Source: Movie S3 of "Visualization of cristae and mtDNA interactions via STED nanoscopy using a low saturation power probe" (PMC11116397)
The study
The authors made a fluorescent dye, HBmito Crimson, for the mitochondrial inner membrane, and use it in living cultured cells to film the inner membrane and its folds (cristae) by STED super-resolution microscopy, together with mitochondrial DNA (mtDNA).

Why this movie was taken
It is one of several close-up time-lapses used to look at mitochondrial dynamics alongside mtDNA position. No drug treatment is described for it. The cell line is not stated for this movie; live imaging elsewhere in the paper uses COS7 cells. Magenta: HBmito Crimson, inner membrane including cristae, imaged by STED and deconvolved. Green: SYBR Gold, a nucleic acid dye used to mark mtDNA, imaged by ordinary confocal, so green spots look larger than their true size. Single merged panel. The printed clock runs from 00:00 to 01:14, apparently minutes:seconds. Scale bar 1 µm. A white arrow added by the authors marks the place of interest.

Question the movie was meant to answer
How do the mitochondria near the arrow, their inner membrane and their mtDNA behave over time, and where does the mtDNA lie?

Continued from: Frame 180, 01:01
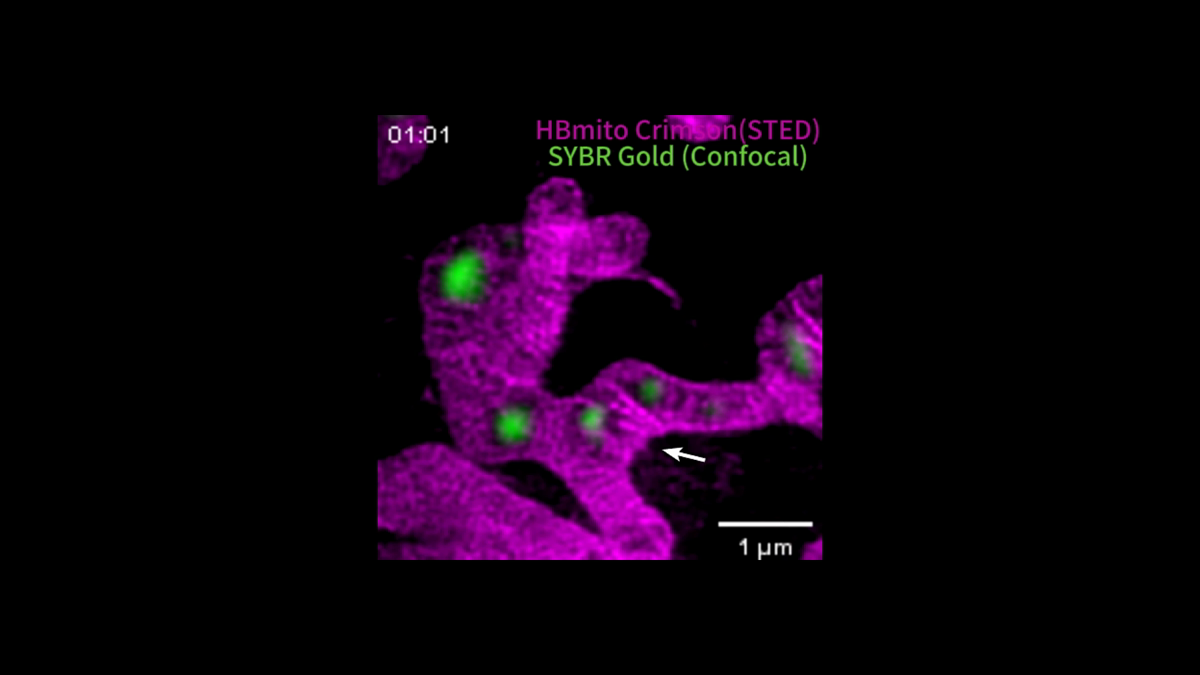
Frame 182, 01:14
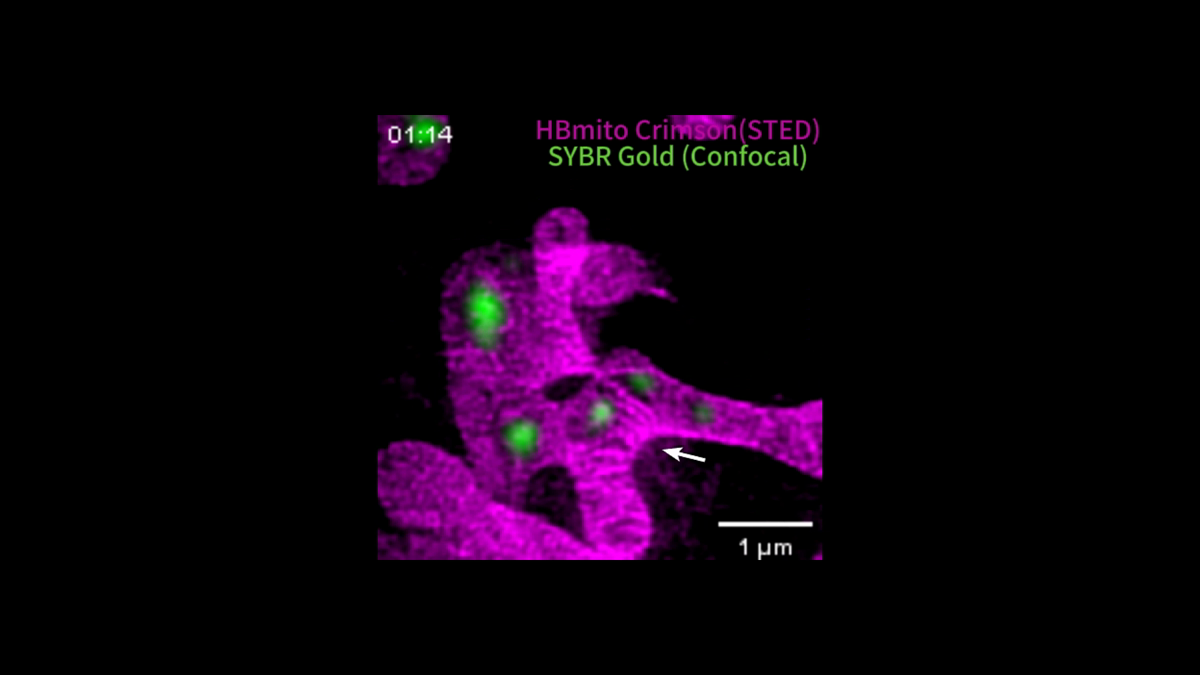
The junction holds while the hooked mitochondrion is pulled nearly straight, which strengthens the case that the two organelles are joined at a branch point. The hook's limb swings down into line with its tip, apparently carrying the upper nucleoid out of view, yet HBmito Crimson stays continuous beside the arrow and no gap reopens. The cristae-like folds now arch around the neighbour's lower nucleoid, probably bent by tension across the junction.

The hook's tip nucleoid and this neighbouring nucleoid draw closer, from about 0.7 to 0.55 µm, but remain on opposite sides of the folds. Membranes have therefore probably joined without visible mtDNA mixing, and an unfused inner-membrane partition remains possible. The tip nucleoid still sits in a poorly stained pocket.

The neighbour's swollen end moves about 0.45 µm toward the junction, and its large SYBR Gold signal elongates, reviving the cluster interpretation. The overlapping mitochondria move about 0.3 µm the same way, so the shift need not come from the junction alone. The open cleft above the junction closes to a hole about 0.5 by 0.2 µm, by contact or by overlap. The thin strand's end stays within 0.05 µm as its base moves past, which again supports anchoring. The bend nucleoid brightens again, so its earlier fading was mainly focus, not bleaching.

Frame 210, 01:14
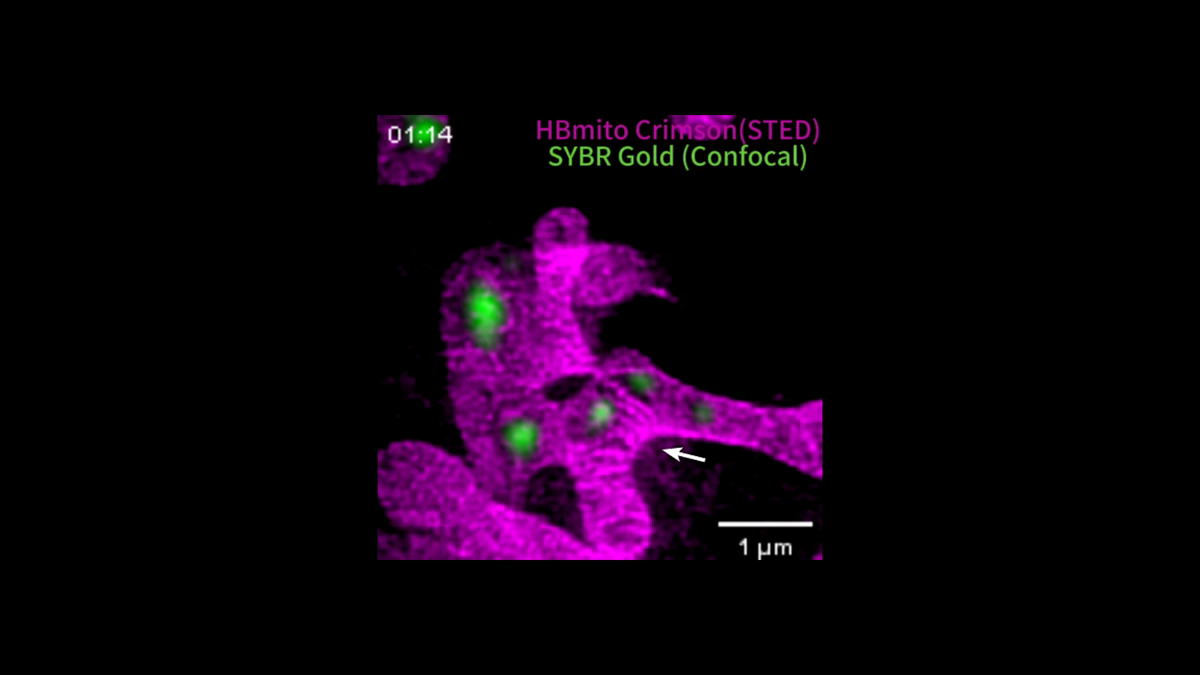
The clock still reads 01:14 and neither channel changes, so this is the same recorded moment held on screen. The junction has been recorded at only two time points about 12 s apart, so its long-term stability remains unknown.

The held view adds some support for joining. Beside the arrow, the hook's boundary runs into the neighbour's lower limb as one smooth, concave, well-stained edge with no notch, as expected of a shared surface under tension. Simple overlap would more likely show two crossing outlines. Just inside that edge, several nearly parallel folds fan between the hook's tip nucleoid and the neighbour's lower nucleoid, while cristae in the lower limb stay transverse.

Each nucleoid borders its own poorly stained pocket, with no SYBR Gold bridge between them. Both lie within roughly 0.5 µm of the centre of the three-way junction. The movie thus ends with a probable fusion that leaves mtDNA from both partners at a new branch point, apparently in matrix spaces between folds, with no visible mixing. Whether the matrices are connected cannot be settled without a matrix marker.

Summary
Mitochondria share membrane and matrix contents by fusing: mitofusins join outer membranes, then OPA1 joins inner ones. At 00:00 the hooked mitochondrion and its neighbour are separate, with HBmito Crimson showing stacked cristae and SYBR Gold showing nucleoids spaced along each tubule. At 00:12 the neighbour's flank fills out around the hook's tip; at 00:24 the tip draws back by 0.2 µm, then follows the neighbour at 00:37. Through all this the tip's lower side stays about 0.1 µm or less from the neighbour, and from 00:24 the closest point is its corner near the arrow. At 01:01 the gap is gone: the tip has probably fused with the neighbour's side, making a branch point, and the neighbour is kinked after the withdrawing hook. At 01:14 the junction holds although the hook has been pulled nearly straight, as expected of a load-bearing connection. Nucleoids move with their local stretch of tubule and cristae persist as it bends. Motors or organelle contacts probably supply the force, but none is labelled. The dimming of nucleoids more likely reflects bleaching or focus than mtDNA loss.

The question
The movie answers partly. Two mitochondria stay closely apposed, partly separate and probably fuse tip to side, forming a new branch point; 00:24, 00:49, 01:01 and 01:14 show this best. Each brings a nucleoid near the contact, so mtDNA ends up beside the branch point without having to travel along either tubule. The two nucleoids come from about 1.1 to 0.55 µm apart but stay on opposite sides of an oblique stack of folds, without visible mixing. Much of that stack was probably already in the hook's tip. Nucleoids often border poorly stained pockets, consistent with matrix spaces between cristae, as in HeLa cells (PMC6712041). Confocal blur prevents exact placement. The 12 s intervals miss the joining event, and neither outer-membrane fusion nor matrix continuity is shown.

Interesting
1. The folds between the two nucleoids at the junction (01:01, 01:14) could be the hook's own cristae, or could include unfused inner membranes left as a partition after outer-membrane fusion. In another fusion filmed in this study (Movie S6), folds clear from the junction and SYBR Gold signal appears between the partners within about a minute; here neither happens in the 12 s or so recorded. Confidence in the folds is high, in a partition low. Photoactivating a matrix GFP in one partner, with an outer-membrane marker and faster STED, would test this; OPA1 depletion should preserve a true partition.

2. At 01:14 the hook's upper edge also seems to meet the overlapping mitochondrion, enclosing an unstained hole about 0.5 by 0.2 µm. One fusion may bring a second site into contact, making a loop. Confidence is low, because overlap in projection would look similar. Three-dimensional STED and longer filming would decide.

3. The neighbour's swollen end stains weakly and holds a very large SYBR Gold signal that changes shape. It may be clustered nucleoids where cristae are sparse. In other work impaired division enlarges and clusters nucleoids (PMC8610998), but untreated A549 cells also have swollen mitochondria with several nucleoids (PMC7993880). Confidence is moderate for clustering, low for the cause. STED of DNA and TFAM, with DRP1 manipulation, would test both.

